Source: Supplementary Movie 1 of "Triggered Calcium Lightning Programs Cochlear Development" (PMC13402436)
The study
The authors image freshly isolated cochleae from rat pups, and some mouse models, in the first days after birth, before the ear canal opens. They study spontaneous calcium activity in the inner supporting cells of Kölliker's organ, a transient structure beside the inner hair cells, and ask how it arises and what it does in development.

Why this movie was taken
It belongs to the basic description of unstimulated tissue, alongside calcium imaging and electrical recordings. It appears to be a greyscale transmitted-light (bright-field) view of a cochlear explant, in one panel; no drug or laser stimulation is mentioned. The paper uses rat pups at postnatal days 4-7 for this part; the exact age is not given, and the caption does not describe the movie. Calcium dye (Cal-520, green) was used in related recordings; whether it is shown here is unsure. The printed clock runs from about 2 s to almost 20 min, roughly 3.4 s per distinct frame (inferred). Scale bar 10 µm. No structures are labelled.

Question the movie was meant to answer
Does the appearance or shape of the unstimulated tissue change over time, and if so where and how?

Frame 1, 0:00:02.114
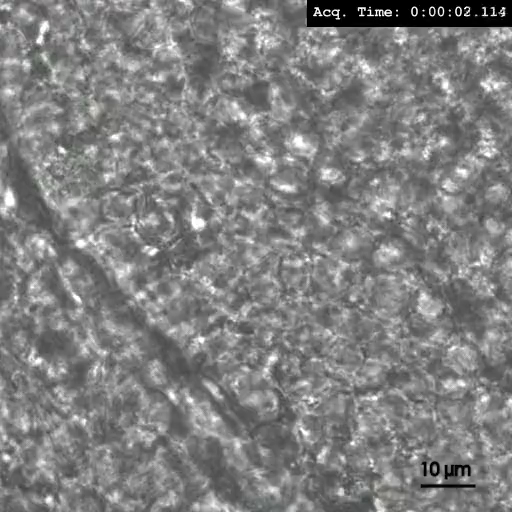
This explant comes from a cochlea that cannot yet hear, and its inner supporting cells generate activity without sound. They are tall, gap-junction-coupled cells packed into Kölliker's organ beside the inner hair cells. In earlier work, these cells release ATP through connexin hemichannels, and the ATP acts on their own P2Y1 receptors, raising IP3 and freeing stored calcium. Calcium opens TMEM16A chloride channels; chloride leaves, potassium and water follow, and the cells shrink (crenate). The expelled potassium depolarises nearby inner hair cells, which drive bursts in auditory nerve fibres and help mature the pathway.

Crenation changes how tissue refracts light, so unlabelled transmitted light can report this fluid loss, though not calcium itself. The recording asks whether unstimulated cells do this, where, and whether they recover.

At the start the epithelium looks intact and tightly packed, with granular cytoplasm and rounded profiles about 5 µm across, probably nuclei or cell bodies in section. A smooth, darker band crosses the tissue obliquely; it could be the border near the inner hair cells, or a vessel or fibre at another depth. No wide gaps part the cells on either side of the band, but one frame cannot distinguish resting cells from cells partway through an event.

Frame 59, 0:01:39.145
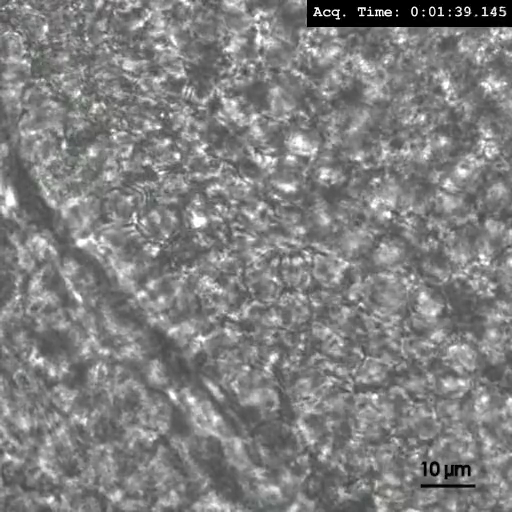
The inner supporting cells have probably begun a spontaneous crenation: after more than a minute of quiet, they seem to lose fluid and shrink, and the change travels. Their texture holds steady until about 1:12. By 1:19 sharp outlines and bright flecks appear in a patch near the upper edge, beside the band's upper end on its broader side. The front then moves along the band, altering central cells by about 1:33 and cells near the lower band by 1:39, with dark borders and fine fringes in its wake. Neighbouring stretches change in order, so this looks like one wave, crossing roughly 100 µm in about 18 s, or 5 to 6 µm/s.

Widened clefts between shrinking cells would bend light this way. The ordered delay suggests a signal passed from cell to cell, probably released ATP raising calcium in neighbours, although neither is visible here.

Cells beyond the band and deepest on the broad side change little, which argues against focus drift or movement of the whole explant. The earlier frame therefore probably showed cells at rest, and the band may mark a tissue boundary. Recovery has yet to be seen.

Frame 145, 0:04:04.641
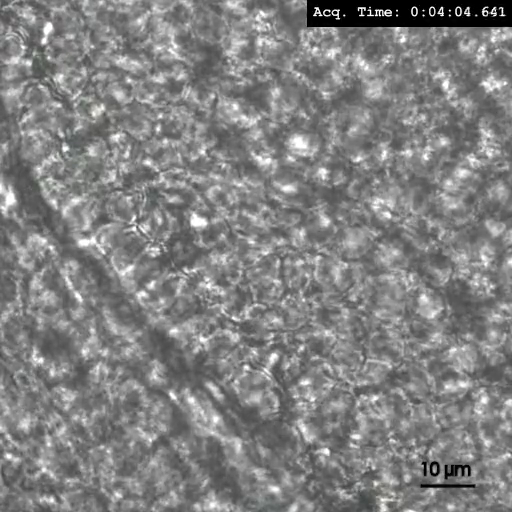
The supporting cells finish the travelling crenation and then shrink again at separate sites while others relax. The first wave keeps going until about 1:43, when cells at the tissue's lower edge change. At 2:14 to 2:18 cells near the upper edge, still altered from the wave, sharpen again over a patch about 40 µm long; this second front fades before the centre. Around 2:50 a third, smaller site adds fine specks among cells near the lower edge. The first event was therefore one long-range wave, and the later ones are local, probably smaller ATP releases. Cells reactivated within a minute were not refractory, though calcium is not visible.

Cells beside the smooth band behave more slowly. Dark outlines at its upper end and the borders of an older cluster sharpen gradually until about 3:15, well after the front passed, so clefts there open late.

Border contrast in the central cells falls from about 3:00 and is roughly halved by 4:04, as expected if calcium fell, chloride channels closed, and ions and water returned. Recovery takes minutes, far slower than onset. Cells across the band still change little, consistent with a tissue boundary.

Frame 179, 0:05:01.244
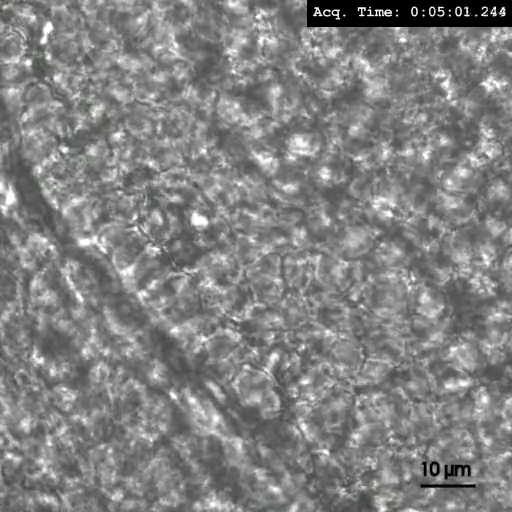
The supporting cells are mostly recovering: those beside the smooth band slowly regain volume, and no clear new shrinkage site opens in this minute. In the older cluster, the nested fringes are still crisp at about 4:25 but weaken over the next half minute, and the outlines at the band's upper end soften too. The curved fringes farther along the band have also lost contrast by 5:01. Closing clefts would explain this, as chloride channels shut and the cells take salt and water back up, probably through cotransporters such as NKCC1.

Recovery is incomplete: a few dark, jagged borders persist in the older cluster, so some clefts probably remain open. The upper-end outlines were distinct by about 2:48 and soften only now, so the volume change there lasts two minutes or more. In earlier work, calcium transients in these cells last only seconds to tens of seconds, so water movement probably outlasts the trigger. Farther from the band, texture shifts slightly at about 4:35, without the sharp outlines of an event.

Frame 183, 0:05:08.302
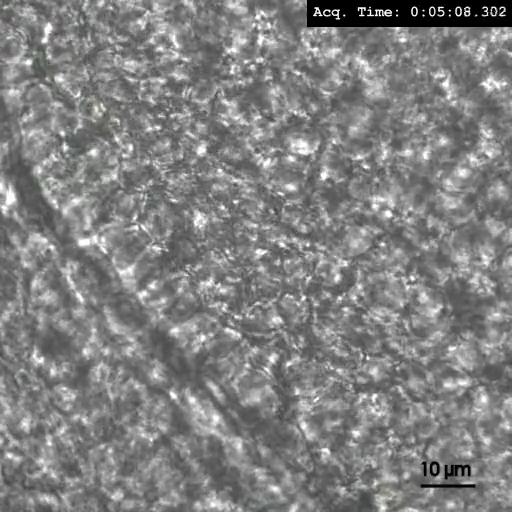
Supporting cells over much of the broad side of the band have probably begun a new, larger crenation, cutting short the recovery. By 5:05 fine bright and dark fringes have broken up the smoother texture and honeycomb cell outlines of the central cells, over a strip roughly 60 µm long. By 5:08 the altered zone reaches the upper edge and further along the lower side, spanning 80 µm or more. Rapid salt and water loss would distort cell borders this way, perhaps before distinct clefts open.

The onset takes seconds, whereas the recoveries took minutes. The centre changes first and outer cells follow, at very roughly 7 µm/s, which fits outward spread by extracellular ATP and perhaps gap junctions, though two steps cannot exclude near-simultaneous release. The wave at 1:19 entered from the upper end and ran one way; this one starts in the middle and runs both ways, so wide events do not need a single origin.

The central cells were swept by that first wave, so cells that had mostly recovered can respond again. Cells across the band barely change, arguing against a focus shift; those right beside the band largely keep their outlines.

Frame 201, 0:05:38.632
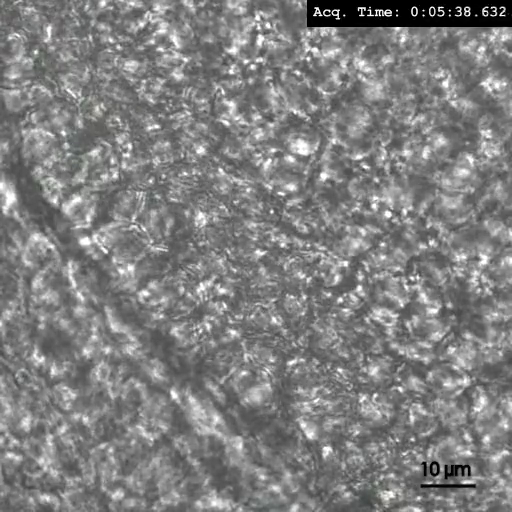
The supporting cells are holding, and in places deepening, the large shrinkage that began about half a minute ago, and it now probably includes cells beside the smooth band. In the older cluster there, borders sharpen over roughly 10 to 20 s into paired bright lines meeting at cell corners. Two facing membranes pulling apart around a fluid-filled cleft would look like this, although light bent at the edges makes the true width uncertain. Similar fine lines appear near the band's upper end.

Deeper in the broad side, the cells keep their fine fringes, while some rounded profiles and dark crescents beside them become clearer, as if cell bodies were drawing in.

Most change comes before about 5:28, with little after, so net water loss has probably slowed toward a plateau. No broad recovery is visible, consistent with volume outlasting a brief calcium trigger or with continued ATP release. Cells across the band still change little. The band-side cells therefore did respond, but later than the central ones, which favours spread over simultaneous onset.

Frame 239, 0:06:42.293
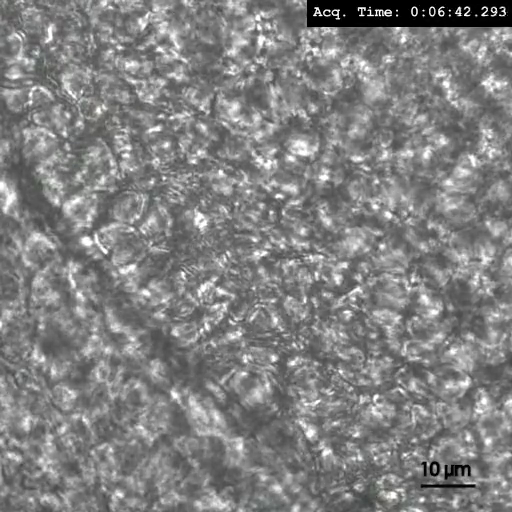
The shrinkage is now going separate ways: supporting cells beside the smooth band keep reshaping, while those farthest from it probably begin to refill. In the older cluster, the straight paired lines at cell corners give way to curved, doubled outlines, as if cells were rounding up and pulling away from neighbours as they lose water. About 30 µm away, at the band's upper end, curved borders and parallel dark lines become distinct from roughly 6:10 to 6:20, and branched borders sharpen among cells farther down the band. The plateau suggested earlier therefore did not hold for band-side cells.

Deep on the broad side, a narrow dark groove beside a bright rounded profile fades gradually, and border contrast falls from about 6:00. Closing clefts would explain this, although a small local shift in tissue height could also blur them. The central cells are not recovering yet: their fine fringes persist and their border contrast still creeps up after more than 90 s. This staggering probably reflects later or renewed ATP signalling near the band, or slower volume change there.

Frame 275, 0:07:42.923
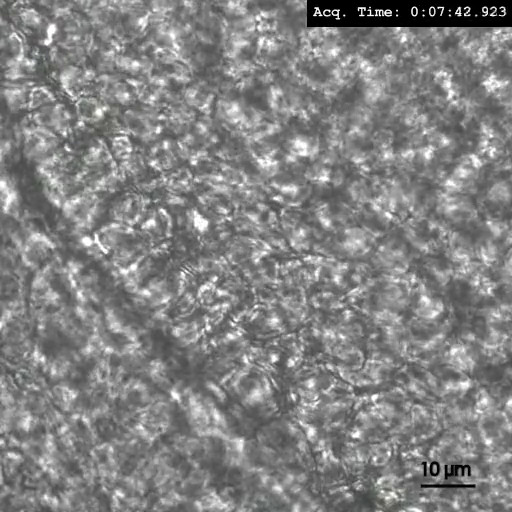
The supporting cells pass the peak of the broad shrinkage in this minute and begin to regain volume, first near the upper edge, while single clefts lower down are still opening. In the older cluster, the curved, doubled outlines fade gradually, leaving one short bright edge against the band, and the parallel dark lines at the band's upper end also weaken. Water returning to the cells would close the clefts this way.

About 50 µm away, farther down on the broad side, thin dark curved borders partly enclose individual cells and branch between them. They build up slowly, over about a minute, and are clearest near 7:28, without the few-second onset seen at 1:19 and 5:05. They are therefore probably late clefts from the 5:05 event rather than a new ATP release. In the centre, border contrast peaks around 7:00 and starts to fall only after about 7:30, as similar borders replace some of the fine fringes.

Sharpening in one place during fading in another argues against a simple focus change. Fast distortion followed by slow cleft opening suggests that water loss and cell separation run on different time scales. Cells across the band remain steady.

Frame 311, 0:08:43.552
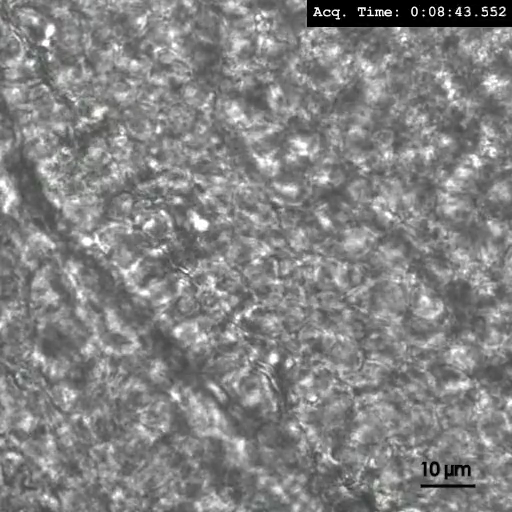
The supporting cells are now recovering together: clefts close across most of the broad side, and no new shrinkage site opens. The thin branching borders farther down lose contrast over 40 to 60 s, and the fine fringes in the centre give way to smoother, granular texture. The outlines at the band's upper end soften as well, and the short bright edge against the band shrinks. Salt and water returning to the cells, probably with little fresh ATP release, would explain a fade this gradual.

A few borders lag behind. Short parallel lines persist between central cells, and nested curved lines become clearer beside the lower band, so single clefts probably stay open or widen while their neighbours close. Cells beside the band are later overall, only about half recovered when central cells are roughly three quarters of the way back.

The branching borders fade along with the centre, which supports reading them as late clefts of the 5:05 event. Recovery from that event has taken more than three and a half minutes and is not quite complete, against seconds for its onset.

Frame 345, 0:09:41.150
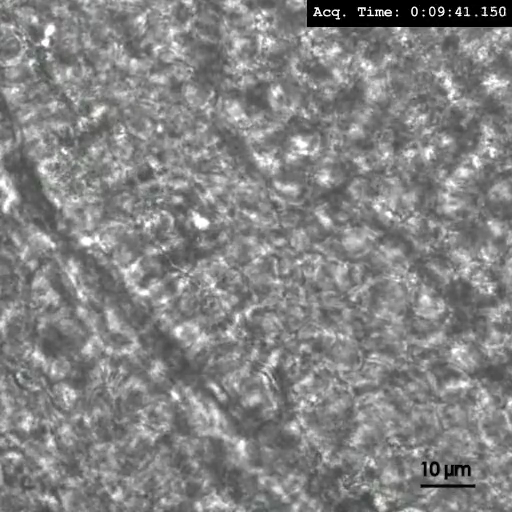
The supporting cells are still slowly refilling, and no new shrinkage event starts in this minute. Beside the band, a rounded cell outline in the older cluster breaks up into granular texture. Between the central cells, the short parallel lines thin gradually to a faint branched line, as would happen if a cleft narrowed back to a junction where several cells meet. Both changes build over tens of seconds, in keeping with slow salt and water uptake.

The nested curved borders beside the lower band soften but persist, so that cleft is probably closing late rather than widening, as I suggested earlier. Near the band's upper end, dark outlines give way to a rounded profile, perhaps a cell regaining its shape, though a small height shift could also reveal it.

With no clear new onset since 5:05, more than four minutes, ATP release is probably low, although calcium signals too weak to change cell volume would go unseen here.

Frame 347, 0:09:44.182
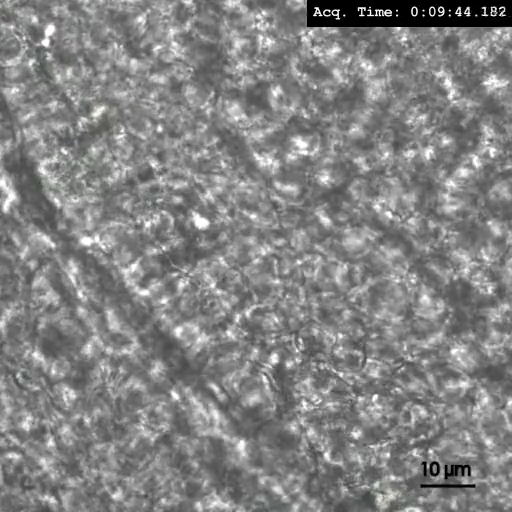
Supporting cells on the broad side, near the lower band, have probably begun a new crenation, ending more than four minutes without a clear new onset. Within a single 3 s step, thin dark curved borders with bright edges appear around individual cells across a patch roughly 40 by 30 µm. One cell is now outlined along its side and base, and its neighbours' smooth texture breaks into sharp flecks and short lines. Clefts opening as chloride, potassium and water leave would look like this.

The patch starts abruptly, like the 5:05 event, but stays smaller. If it spread from its middle, the signal moved at least 6 µm/s; one step cannot show direction or rule out simultaneous release. The central branched line, the older cluster and cells across the band do not change, arguing against a focus shift.

The site borders the cleft still closing beside the lower band, so ATP release there may have been building unseen. Local events therefore occur after a broad one as well as before it.

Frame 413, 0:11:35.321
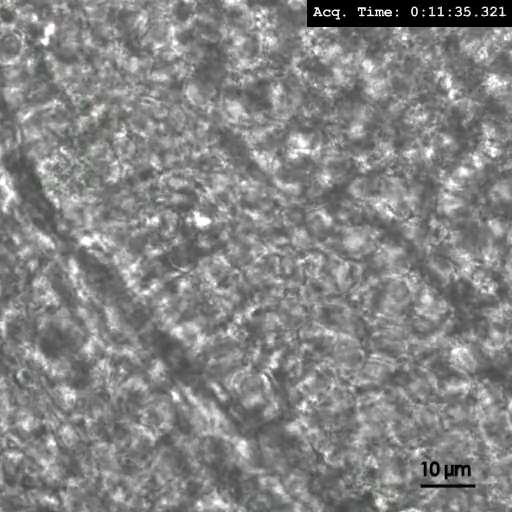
The supporting cells near the lower band have largely regained volume, so this crenation was short as well as local. By 9:47 the change has reached the tissue's lower edge, and it spreads only weakly toward the centre. Borders are sharpest about 10 s after onset, and at 10:01 one small cell is almost fully ringed. Contrast is halved by about 10:16; by 10:21 most of these borders have gone, and by 10:41 smooth granular texture has replaced them.

The sharp phase therefore lasts about 30 s, against minutes for the 5:05 event, so my earlier view that recovery always takes minutes was too general. A smaller ATP release probably opens chloride channels briefly, leaving less salt and water to recover, while undisturbed neighbours may help through gap junctions.

Recovery is uneven: one cell's curved side stays visible until about 11:15, fine parallel lines beside it persist, and the nested borders against the band remain, perhaps as slow-closing clefts. No comparable new site opens, and cells across the band change little.

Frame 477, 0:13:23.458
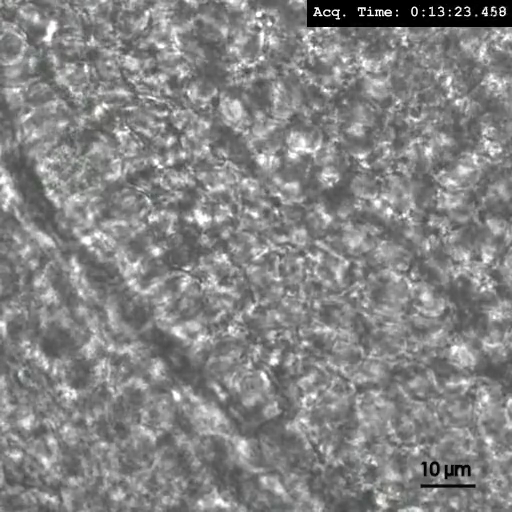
The supporting cells crenate twice more, with quiet between. Central cells on the broad side, about 20 µm from the band, open first: the change begins by about 12:00 and moves weakly toward the lower edge by 12:09, when thin dark borders outline several cells. These weaken after 12:29 and are mostly gone by 12:50. That brief course resembles the 9:44 event and probably reflects a small ATP release.

The next event begins in an unusual place. By 13:10 cells deep on the broad side, some 55 µm from the band, gain bright and dark flecks, and over the next 7 s a faint change spreads toward the band and into the centre. At 13:20 cells near the upper edge then break abruptly into jagged dark lines with bright edges, over roughly 30 to 40 µm, as if chloride, potassium and water had just left them. This order suggests a signal arriving from the deep side, or two releases close in time. The upper region also began the 1:19 wave, so its cells can respond again.

The nested borders beside the lower band have softened to a rounded cell outline, supporting slow cleft closure there. Cells across the band barely change, which argues against focus drift.

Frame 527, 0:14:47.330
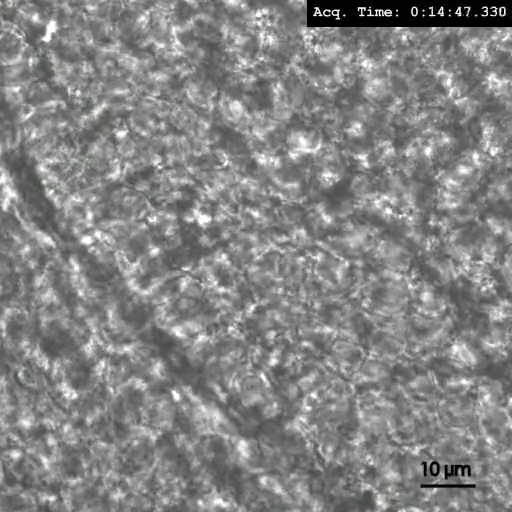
The supporting cells between the upper edge and the centre are regaining volume, and no clear new shrinkage site opens. Their jagged, bright-edged borders are crispest at about 13:30, are still plain at 13:50 and lose half their contrast by about 14:10; by 14:40 granular texture has mostly replaced them. Deep cells on the broad side, which changed first in this event, fade over the same period, a little more slowly. Recovery therefore takes about a minute: longer than after the brief 9:44 event but far shorter than after the broad 5:05 one. Recovery time seems to depend at least partly on the size of the event, probably because a small ATP release drives out less salt and water.

A bright oval profile at the patch's edge becomes smaller and rounder as the clefts fade, perhaps a cell body or nucleus shifting as its surroundings refill. A thin curved line nearer the band persists, either a slow-closing cleft or a fixed cell border. Cells across the band stay steady, so a focus change is unlikely.

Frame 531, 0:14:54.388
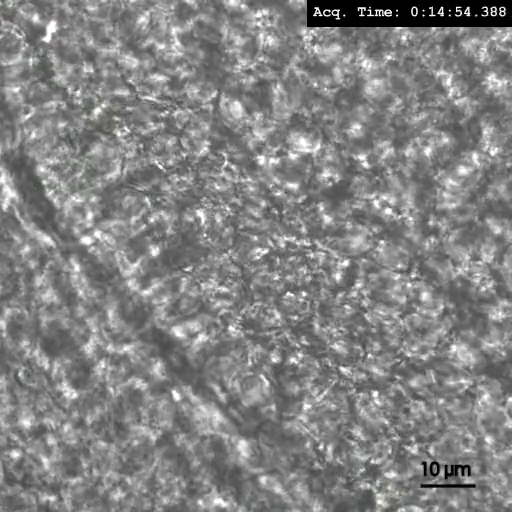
The supporting cells have probably begun another broad crenation from the centre, nearly ten minutes after the 5:05 one, and this time its direction is clearer. At 14:47 the tissue is quiet. By 14:51 the central cells, over a strip roughly 55 µm long and 30 µm wide, have broken into short dark lines and bright flecks. By 14:54 the change reaches cells toward the upper edge and farther down the broad side, and by 14:58 the outermost cells in view. Cells would scatter light this way as salt and water leave and clefts begin to open.

The front advances very roughly 10 µm/s in each direction if it is one wave, limited by one view every 3 to 4 s. Outward spread both ways supports ATP relay from a central source over simultaneous release. Both this event and the 5:05 one start centrally, so a favoured release site may lie there, although the 1:19 wave came from the upper end.

Cells that crenated about 90 s earlier join in, so they can respond again by then. The rounded cell beside the lower band and cells across the band barely change, which argues against a focus shift.

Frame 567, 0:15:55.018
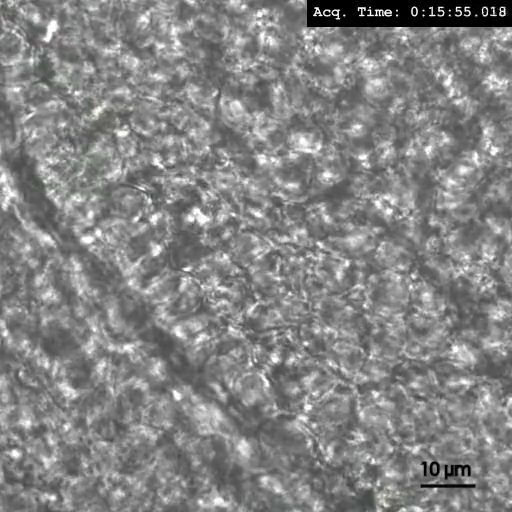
The supporting cells are moving from the abrupt start of this broad crenation into a slower phase, in which some clefts open further while many cells probably begin to refill. The fine flecks in the central cells hold until about 15:14, then give way over 20 to 30 s to smoother cell interiors and fewer, longer borders, as if small membrane distortions were settling into distinct clefts between whole cells. A pair of parallel dark lines between central cells sharpens by about 15:24, stays crisp to 15:44 and is softening by 15:55, probably one cleft opening and starting to close.

Closer to the band, curved outlines also emerge around individual cells, including a doubled edge lower down. Band-side cells therefore change later than central ones, as after 5:05, which fits ATP reaching them late or their slower shape change. The rounded cell beside the lower band keeps its form, and cells across the band stay steady. Recovery is partial after a minute, longer than most local events here.

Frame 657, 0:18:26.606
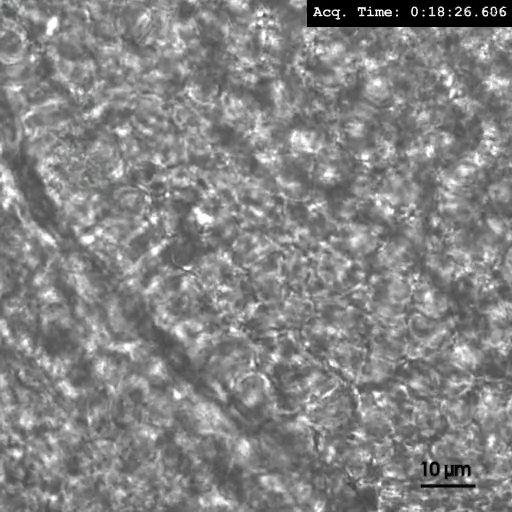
The central supporting cells finish recovering from the 14:51 crenation, and then a new event starts near the lower edge and spreads up the broad side. In the centre, the parallel dark lines and fine borders weaken from about 16:18 and are mostly granular texture by 17:12. This recovery takes roughly two minutes, against more than three and a half after 5:05, so broad events differ in how long their volume change lasts.

Near the lower band, one cell's borders brighten abruptly at about 17:12, in a patch only some 15 µm across; its neighbours change faintly 3 s later, and the borders soften by 17:59. This was probably a small ATP release that failed to spread far.

At about 18:02 the larger event begins: sharp flecks and short lines appear over 35 to 40 µm of tissue near the lower edge, and weaker change moves toward the centre by 18:08, at roughly 6 µm/s. Borders there are still crisp at 18:26, as if clefts were open among several cells. Both events lie near the 9:44 site, so a second favoured source is possible. Cells across the band stay steady.

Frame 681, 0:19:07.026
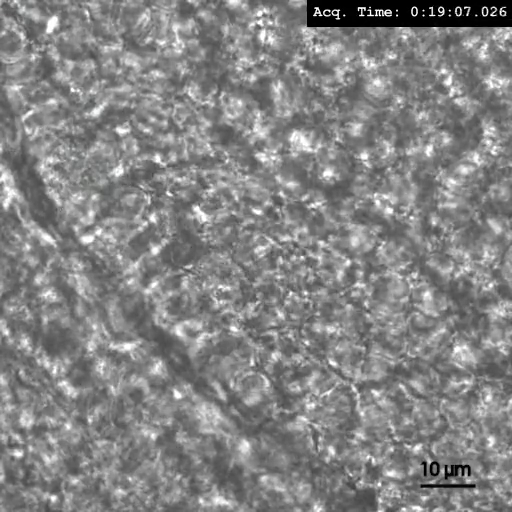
The supporting cells near the lower band are recovering when the centre abruptly begins another crenation. The lower-band flecks and short lines soften over about half a minute, leaving a few branched borders, as if most clefts had narrowed while some junctions stayed open. Meanwhile, between about 18:30 and 18:40, cells between the centre and the upper edge sharpen slightly, perhaps a weak local event or a late arrival of the signal from below.

The centre stays steady until 19:00. At about 19:04 a faint patch some 15 to 25 µm across changes between the centre and the band, and by 19:07 fine dark specks and short lines break up cell interiors over roughly 50 µm. Fast chloride, potassium and water loss would do this, probably after ATP release. The fine fragmentation resembles the first seconds at 5:05 and 14:51, so this may become another broad event, although its spread cannot yet be judged. The repeated central start strengthens the case for a favoured release site there.

The thin curved line near the band loses its bright edge as the crenation starts, so it is probably a deformable cell border or cleft, not the fixed border I suggested. Cells across the band barely change.

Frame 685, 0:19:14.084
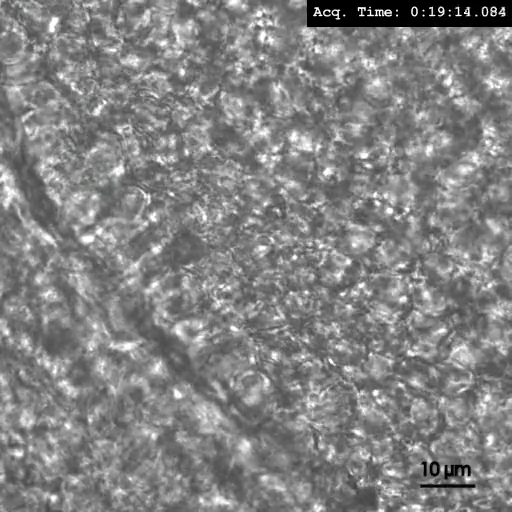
The supporting cells now turn the central crenation into another broad event, as the shrinkage spreads outward. At 19:07 fine fragmentation is mostly central. By 19:10 it thickens there and new lines appear between the centre and the upper edge. By 19:14 fine parallel fringes reach that edge and cells farther down the broad side, so the altered zone fills most of the visible broad side, some 80 to 100 µm long. Between 19:07 and 19:10 the upper front advances about 25 µm, near 7 to 8 µm/s, within the rough range of the earlier broad events. A stepwise advance favours relayed ATP release over simultaneous firing.

Lower-band cells, only partly recovered, change again: a bright branched border breaks into finer texture, perhaps as renewed water loss reshapes it. The curved line near the band regains its bright edge, supporting a deformable border. Broad events have now begun at 1:19, 5:05, 14:51 and 19:07, so triggering is irregular. The rounded lower-band cell and those across the band barely change.

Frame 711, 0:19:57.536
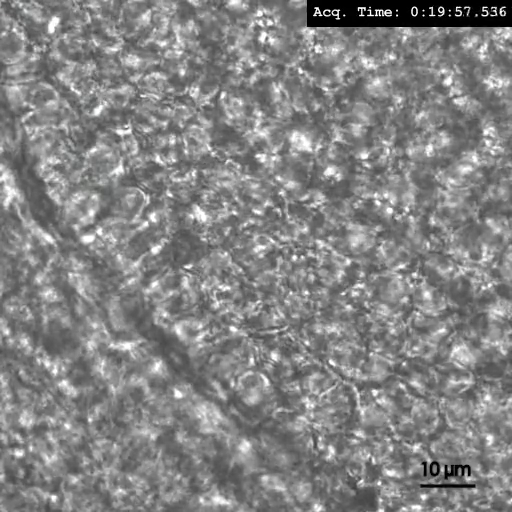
The supporting cells pass from the fast onset of this broad crenation into its slower phase: spread has stopped, and diffuse membrane distortion gives way to fewer, distinct clefts. Between about 19:20 and 19:40, fine fringes in the central cells coarsen into smoother interiors with separate borders, probably as some cells begin to refill while gaps between others widen.

One junction between central cells and the lower band shows parallel dark and bright lines already at 19:14, which are crisp by about 19:34 and hold to 19:57. A similar pair sharpened at the same place, between the same neighbours, within half a minute of the 14:51 onset, so the same weak junction is probably reopening. Near the lower band, the finely broken border returns as a bright, branched outline, and parallel lines at the band's upper end sharpen late, again suggesting delayed band-side responses.

The rounded lower-band cell and cells across the band stay steady. Recovery is only partial when the recording ends, so this event's full duration remains unknown.

